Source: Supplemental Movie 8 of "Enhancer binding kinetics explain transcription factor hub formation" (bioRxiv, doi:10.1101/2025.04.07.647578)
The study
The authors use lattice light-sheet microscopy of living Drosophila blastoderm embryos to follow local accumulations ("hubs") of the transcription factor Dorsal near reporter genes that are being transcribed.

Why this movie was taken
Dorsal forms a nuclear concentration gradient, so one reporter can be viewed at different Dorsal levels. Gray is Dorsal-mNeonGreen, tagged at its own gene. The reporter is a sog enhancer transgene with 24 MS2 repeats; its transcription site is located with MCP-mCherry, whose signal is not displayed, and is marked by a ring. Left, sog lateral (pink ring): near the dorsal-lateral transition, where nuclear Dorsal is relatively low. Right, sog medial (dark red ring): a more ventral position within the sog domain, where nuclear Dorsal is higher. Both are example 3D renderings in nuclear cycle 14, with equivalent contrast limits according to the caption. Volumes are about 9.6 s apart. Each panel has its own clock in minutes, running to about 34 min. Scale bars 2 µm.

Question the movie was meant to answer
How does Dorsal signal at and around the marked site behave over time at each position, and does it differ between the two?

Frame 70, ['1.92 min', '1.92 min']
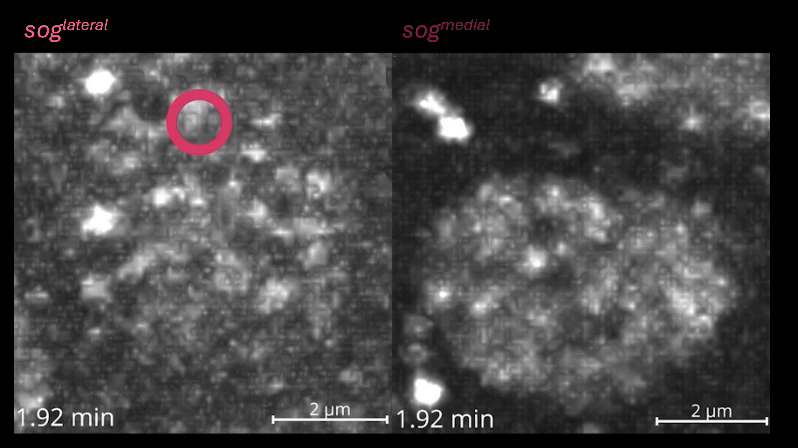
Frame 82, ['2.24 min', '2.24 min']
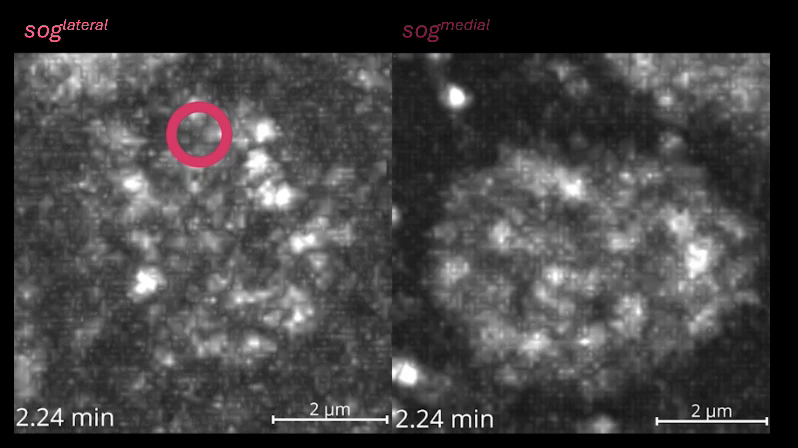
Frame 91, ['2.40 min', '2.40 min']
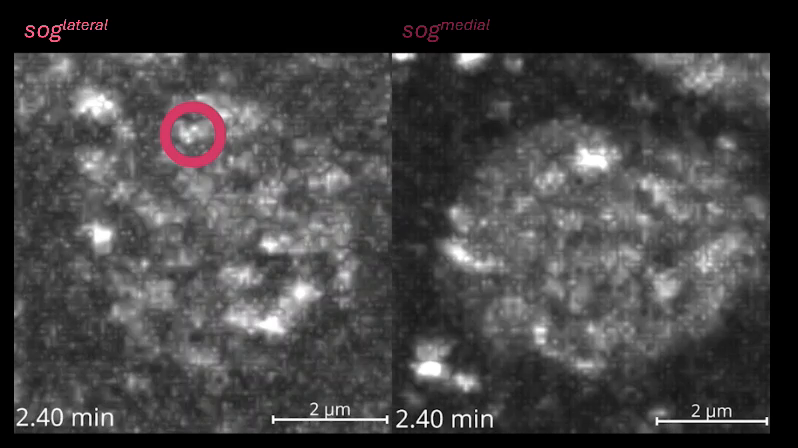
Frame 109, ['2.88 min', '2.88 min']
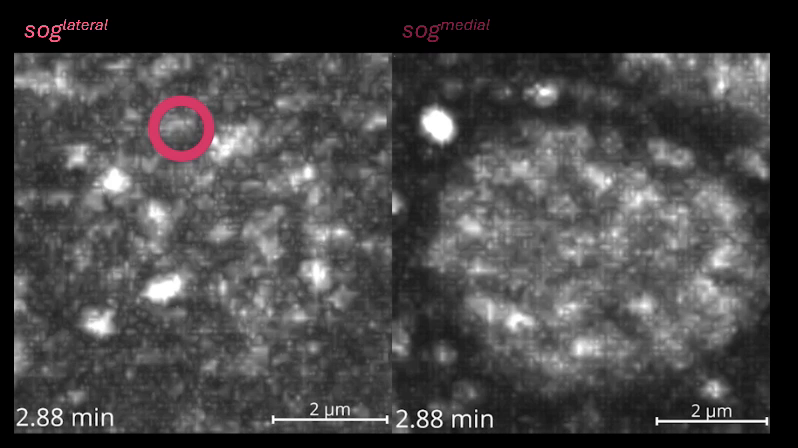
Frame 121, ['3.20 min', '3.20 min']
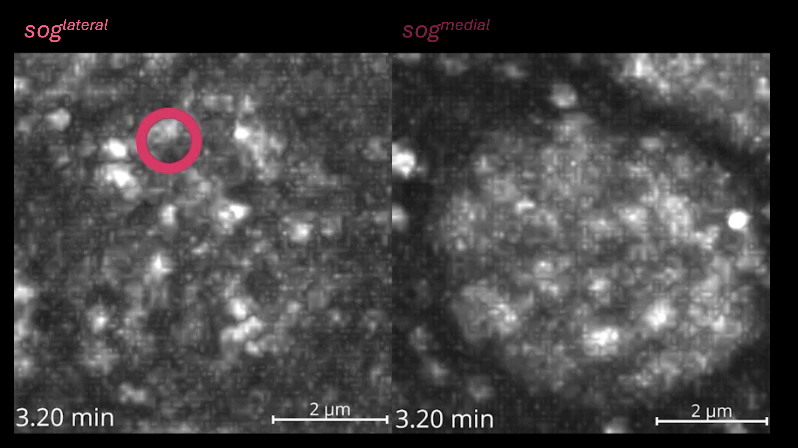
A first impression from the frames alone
The lower-Dorsal position shows the stronger and more frequent Dorsal gathering at sog. In the frames, compact Dorsal accumulations fill or touch the lateral ring many times (for example 2.08, 3.36, 4.00, 9.76, 11.84-12.00 and 20.49 min). The medial ring stays close to its surroundings apart from small, short puncta, although that nucleus holds more Dorsal from about 2.7 min. My notes put enrichment above 1.3 times local at about half of lateral volumes before 10 min and about one in twenty at the medial site. If bulk concentration set hub strength, the order should be reversed. Inference: local gathering may depend more on chromatin state, Zelda or enhancer position than on nuclear Dorsal, or clusters may stand out less where unclustered Dorsal is high. There is one nucleus per position, depth is projected, and the medial gene lies near the rim for much of the movie.

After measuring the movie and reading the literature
Dorsal gathers more visibly at sog where scarcer
In this movie the gene-regulating protein Dorsal stands out from its surroundings at the marked gene more often in the nucleus containing less Dorsal; this is one nucleus of each kind, and the paper already plots the same but much smaller difference in 42 nuclei and puts it down to the brighter background in Dorsal-rich nuclei.

What cannot be settled comes first: the movie has one nucleus per position, depth is projected, and no other movie shows a medial sog. It describes a pair, not a rule.

Dorsal enters nuclei in a gradient, and sog is transcribed across a wide part of it. In this pair Dorsal stands out at sog more in the nucleus that holds less of it. Between 5.7 and 20.6 min the lateral ring exceeded 1.3 times its surroundings in 32 of 93 volumes and the medial ring in 4 of 93; means were 1.24 and 1.04, random sites about 1.07 and 1.06. Removing volumes with an extrapolated ring leaves 27 and 4 of 85. The difference fades after about 20 min. It is a difference in contrast: total brightness inside the rings is nearly equal, 92.7 and 89.6 gray.

The paper already plots this. Fig. S4, with 18 lateral and 24 medial nuclei, shows higher relative enrichment and more long-lived events laterally, and the text blames higher medial background. The population centres, about 1.24 and 1.18, are close to what a fixed excess on a brighter background would give (my arithmetic: 1.13-1.20). The original argument that 'the order should be reversed' mixes contrast with amount, and nothing measured here bears on Zelda or chromatin.

The pair goes beyond dilution. Lateral ring contents placed into the medial ring would pass 1.3 in 32% of 75 volumes; 4% do. Patches from elsewhere in the lateral panel give 10.5%, so part of that rise comes from the method. Nor is rim position to blame: away from the rim, 0 of 26 medial volumes pass. Nucleus-to-nucleus variation, depth or tracking remain, untested.

Elsewhere lateral sog is enriched in S5 but only weakly in S7; non-target hb(l) is not in the same window, though it is later. sna sites in ventral nuclei are enriched after 6 min, so high background need not hide hubs, but sna has more binding sites.

A loose end stays in the published figures: the simulation does not reproduce the lower enrichment (S9D), and the medial profile is nearly flat. Against this, locus intensity at sog rises with nuclear intensity (S3A). I give a lower absolute medial excess 12%. The nearest other work, on Bicoid, reports maintained hubs at low concentration and cluster amplitude rising with concentration. The observation is real in this pair, ordinary and already reported.

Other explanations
(a) Chromatin, Zelda or position making sog occupancy stronger at low Dorsal: about 10%. For: lower excess over surroundings at the medial site. Against: no perturbation, one pair, total ring brightness equal. Untested here.

(b) Saturated binding, so bound Dorsal does not rise with nuclear Dorsal: about 45% as contributor. Fits near-equal ring brightness. Against: Fig. S3A shows intensity at the locus rising with nuclear intensity at sog (R2 0.88), though that intensity includes unbound background.

(c) Medial ring misplaced: about 15% as the whole cause. Against: survives removal of extrapolated volumes. The ring line hides 0.35-0.6 µm, so small errors cannot be excluded.

(d) Rim position: about 10%, lowered. Came out against: no enrichment away from the rim, 0/26. Depth: cannot be tested in a projection; about 30% as contributor.

(e) High background always hides hubs: against. sna sites remain enriched (S5 1.267 vs 1.044, S7 1.433 vs 1.102), one nucleus each; sna has more binding sites and contrast is adjusted separately, so not a clean test. S7 sna did not exceed control before 6 min (1.022 vs 1.194).

(f) Chance between nuclei: open; biological n=1 per position.

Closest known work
PMC13651869 (opened; published version of the source): same comparison, result and explanation. Nothing remains new in the observation.
PMC12026892 (opened at passages; preprint version 1): sog above hb(l), hubs at low Dorsal; no medial comparison in the passages returned.
PMC5666676 (opened; Bicoid): hub characteristics kept, relative ChIP enrichment at some enhancers higher where Bicoid is scarce, linked to Zelda. Same kind of relative effect, different factor and method.
PMC11691696 (opened; Bicoid): cluster amplitude rises with nuclear concentration, the opposite direction for absolute strength.
PMC4617966 (opened): Dorsal binding at sog needs Zelda; no comparison by position.

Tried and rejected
- Rim position as the cause of the medial deficit: rejected, 0/26 enriched away from the rim.
- 'More Dorsal at the lateral site' in total: rejected, 92.7 vs 89.6 gray.
- After 20.6 min: no enrichment at either site; ring steps suggest interpolated or held positions after about 25 min (lateral) and 30 min (medial).
- Saturation: negligible.
- Early medial ratios below 1: partly extrapolated ring, not claimed.
- First script for other movies gave no output, rewritten.
- Two searches did not find the cited zen work; reference 46 not read.
- Lateral controls cannot be confined to the nucleus; near-locus controls used.

